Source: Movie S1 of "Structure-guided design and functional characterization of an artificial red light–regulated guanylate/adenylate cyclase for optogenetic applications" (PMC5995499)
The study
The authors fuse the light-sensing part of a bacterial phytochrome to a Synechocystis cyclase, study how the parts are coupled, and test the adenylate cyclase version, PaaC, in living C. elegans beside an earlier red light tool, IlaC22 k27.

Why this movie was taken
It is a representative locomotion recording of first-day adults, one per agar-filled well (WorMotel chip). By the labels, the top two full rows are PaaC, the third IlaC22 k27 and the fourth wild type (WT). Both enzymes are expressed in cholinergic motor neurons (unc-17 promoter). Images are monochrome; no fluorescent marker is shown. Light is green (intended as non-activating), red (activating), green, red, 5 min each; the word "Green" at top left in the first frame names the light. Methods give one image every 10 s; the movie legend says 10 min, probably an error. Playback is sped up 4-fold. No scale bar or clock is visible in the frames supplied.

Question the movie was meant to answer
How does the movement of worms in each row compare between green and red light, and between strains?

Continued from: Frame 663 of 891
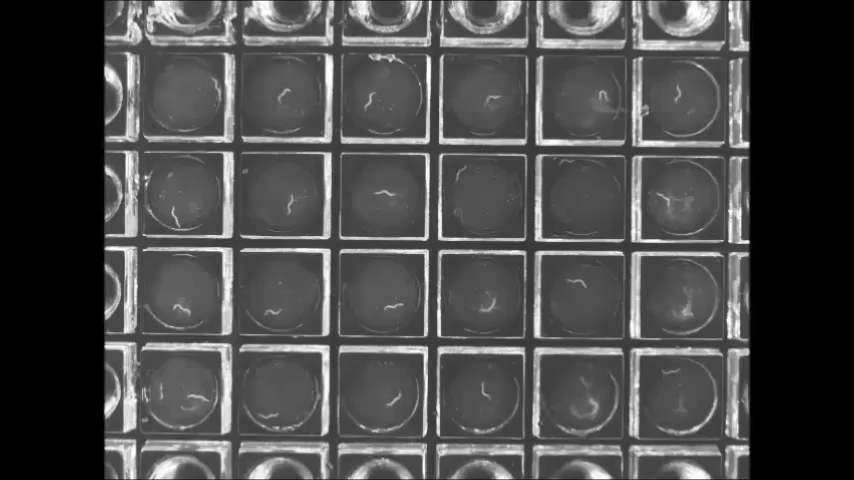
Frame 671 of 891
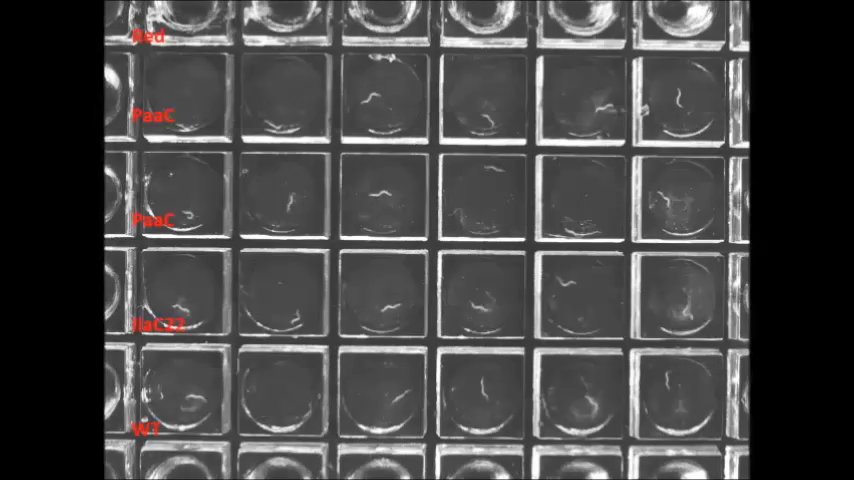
Red light has returned, so it should again be switching on the cyclases in the cholinergic neurons, but the motor circuits do not yet show clear recruitment. Across the switch, about four of twelve PaaC worms are displaced by roughly a body length or more, one by about two and a half. Two of these appear to reach their lower rims, where the new lighting makes glare hard to tell from worm. Two more unfold or hook within about half a body length or slightly more, five stay nearly still, and one is lost from its upper rim.

One of six IlaC22 k27 worms moves just over a body length. No wild type clearly travels that far, though one turns and another is lost from view.

The longest displacement is large for 10 s, so a short pause in recording at the switch is possible and part of this movement may predate red. Wild types moving less than PaaC worms gives little support for a shared reaction to the lighting change, but the numbers are small. If cAMP is building, still PaaC worms should begin travelling over the next captures.

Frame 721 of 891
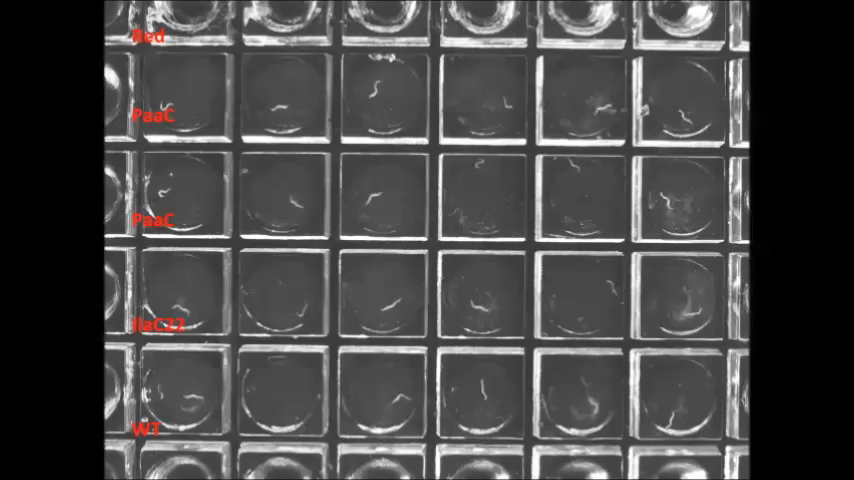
Renewed red light brings partial recruitment in PaaC, modest against the controls. Over roughly 70 s, six of twelve PaaC worms travel about a body length or more. Two range widely: one goes up the side of its well, back down and across, while the other runs up, down and up again. Another leaves the lower rim for mid-well. A previously still worm departs after about 30 s, and three more resting worms swing or shift slightly only in the last 10 to 20 s.

These late starts would fit cAMP and kinase signalling gradually raising acetylcholine release, but at least two PaaC worms hold nearly fixed postures. One of six IlaC22 k27 worms crosses its upper well, and two of six wild types relocate, one around its rim and one downward, so spontaneous roaming could account for part of the PaaC movement. In the first red period, put in true order, the opening minute or two was similarly modest and the nine of twelve travellers came only after about two minutes, so a response of that size need not have appeared yet.

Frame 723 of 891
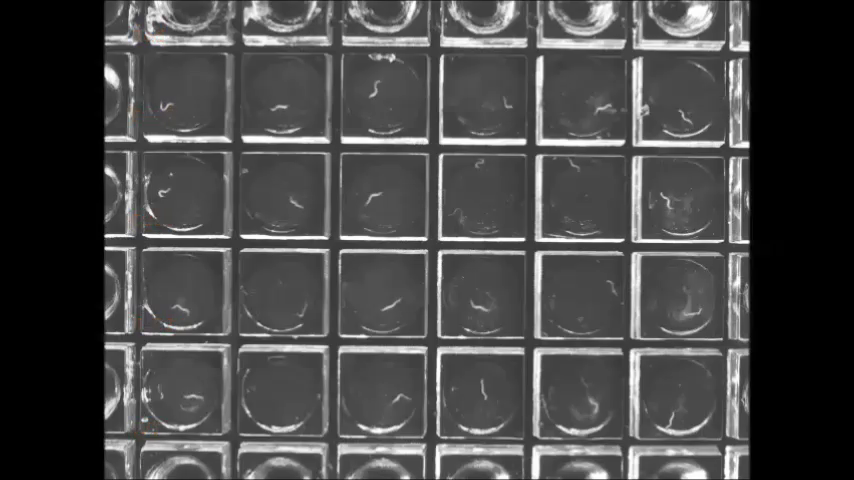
No worm in any strain visibly changes its body bends or position, so this interval says nothing new about cAMP signalling or motor output. Roaming and resting PaaC animals hold the same postures alike, as do the IlaC22 k27 and wild-type worms. A simultaneous halt across genotypes is implausible, and at about seven movie frames per 10 s image these two frames most likely show the same capture.

The captions vanish here, but by timing the light is still red, a little over a minute into the second period, so the phytochrome sensors should remain activated. One PaaC worm that the row label partly covered is now fully exposed, and this is not movement. Whether the PaaC worms that had only begun to shift go on to travel, as slowly building cAMP would predict, must be judged from later captures against wild type.

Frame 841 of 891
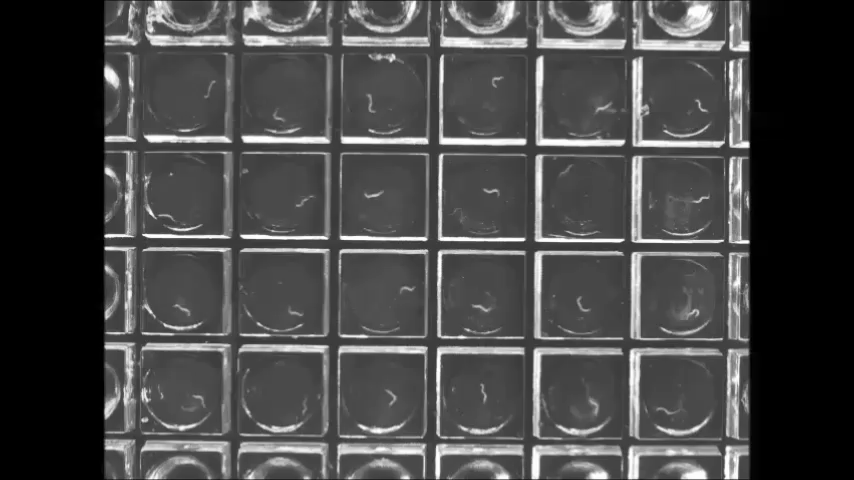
PaaC motor circuits sustain broad travel while by timing red light continues into its fourth minute. Over roughly 160 s, seven of twelve PaaC worms travel. Five roam throughout, one lapping its well, and two that had stayed local leave after about 40 to 60 s; one of these later coils tightly and changes direction, probably an omega turn. Five stay local, one almost motionless.

Two of six IlaC22 k27 worms relocate by one to two body lengths, and one of six wild types follows its rim and then settles. Neither strain matches the sustained PaaC roaming, so light alone explains it poorly here.

The gain over green is small, however. In a similarly long stretch of the preceding green period eight PaaC worms travelled, and the average distance crawled was only about a tenth less, roughly 0.37 against 0.40 body length per 10 s. What changes is mainly that movement climbs after about the second minute of red and stays up, as gradually accumulating cAMP and kinase-enhanced acetylcholine release could make it do. A rise after about two minutes also appeared in the first red period, but it then declined, so chance bout switching remains possible.

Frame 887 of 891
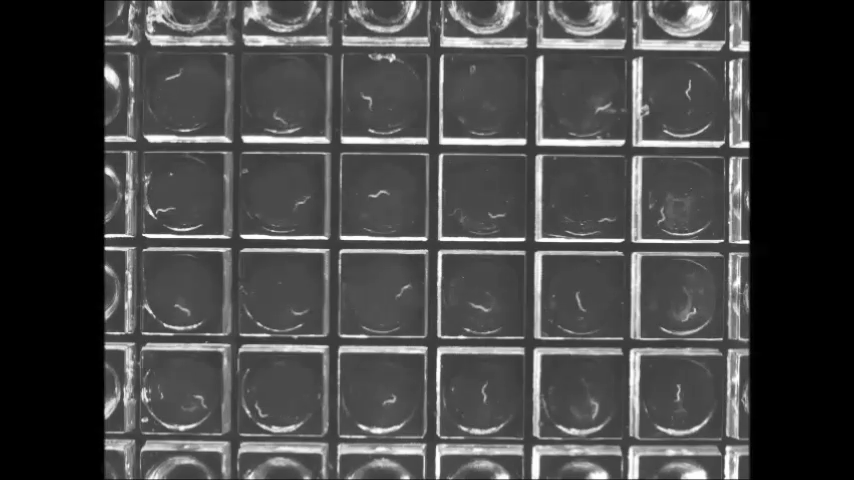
PaaC motor circuits keep their lead through what is by timing the final minute of red, unlike at the end of the first red period. Over roughly 60 s, seven of twelve PaaC worms travel. One circles its well nearly twice, about thirteen body lengths or some 0.2 mm/s, brisk for *C. elegans*; its best minute in green covered about ten, so this animal was already a fast roamer and red adds perhaps a third. Another coils tightly, probably an omega turn, then crosses its well. The other five stay local.

All six IlaC22 k27 worms stay local, though one coils and reopens. One wild type follows its lower rim to the far side and another shifts about a body length; the others mostly rebend or stay still.

Sustained PaaC cAMP raising acetylcholine release fits this contrast better than light alone does. IlaC22 k27 shows no clear red response in this recording. But PaaC also often led in green, and reversal was never clean, so strain background, activity in green and slow deactivation remain possible.

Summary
Cholinergic motor neurons drive the body bends that move each worm. PaaC and IlaC22 k27 should let red light raise cAMP there, probably increasing acetylcholine release; in C. elegans another light-activated cyclase in these neurons does raise transmitter output and crawling speed [PMC12088594]. At 10 s per image the movie lasts about 20 min. The first red block is shown out of order: frames 361-437 continue from the first green period and lead into frames 227-355.

In the first green period (0-5 min) some PaaC worms already roamed, about eight of twelve relocating over 150 s, while most IlaC22 k27 and wild-type worms stayed local. In true order, red began quietly (frames 361-437, about 5-7 min), PaaC travel then broadened to about nine worms two to three minutes into red (frames 241-279), and narrowed again before green (frames 279-355). When green returned (10-15 min), PaaC movement did not fall promptly, and only near 15 min did wide roamers drop to three. In the second red period PaaC travel rose after about two minutes and stayed up, about seven worms travelling, one at about 0.2 mm/s. Worms in every strain alternated between local bending and travel, sometimes after tight, probably reorienting, turns.

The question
The movie answers this partly. PaaC worms averaged about 0.30, 0.33, 0.35 and 0.47 body length per 10 s in green, red, green and red. Only the last step is clear: eleven of twelve moved more than in the preceding green. Their movement did not fall after the first red (frames 445-609), so reversal is not shown. IlaC22 k27 gave 0.12, 0.14, 0.22 and 0.11, with no red increase. Wild types gave 0.08, 0.19, 0.11 and 0.14: they moved less than PaaC on average throughout, but all six averaged more in red than in green, so a small effect of the light itself, or of changing conditions, cannot be dismissed. The PaaC lead over wild type was already present in the first green period. With twelve, six and six worms, and two habitual PaaC roamers carrying much of the mean, a red effect is plausible but unproven, and a reversible one is not demonstrated.

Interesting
1. PaaC worms often led without red light. Their cyclase may be active in green or deactivate slowly, or strain background may differ. The lead is moderately certain, its cause is not. A catalytically dead PaaC, recordings in darkness and a cAMP sensor would separate these.

2. PaaC worms responded unequally: some roamed while others held nearly fixed postures under the same light. Dwelling signals may override raised cAMP, or expression may vary. I am confident of the variation, unsure of its source. Measuring each worm's enzyme level, and repeating the test off food or in serotonin or PDF mutants, which alter dwelling and roaming [PMC10752585], would help.

3. In both red periods PaaC movement rose only after about two minutes; it then fell in the first but persisted in the second. A slow build-up of cAMP and kinase signalling could explain the delay, phosphodiesterase feedback the fall, and leftover signalling the later persistence. Confidence is low, because PaaC movement also drifted upward within green and spontaneous bouts could produce all of this. Repeated red pulses with varied green gaps, cAMP imaging and a *pde-4* mutant would test it.

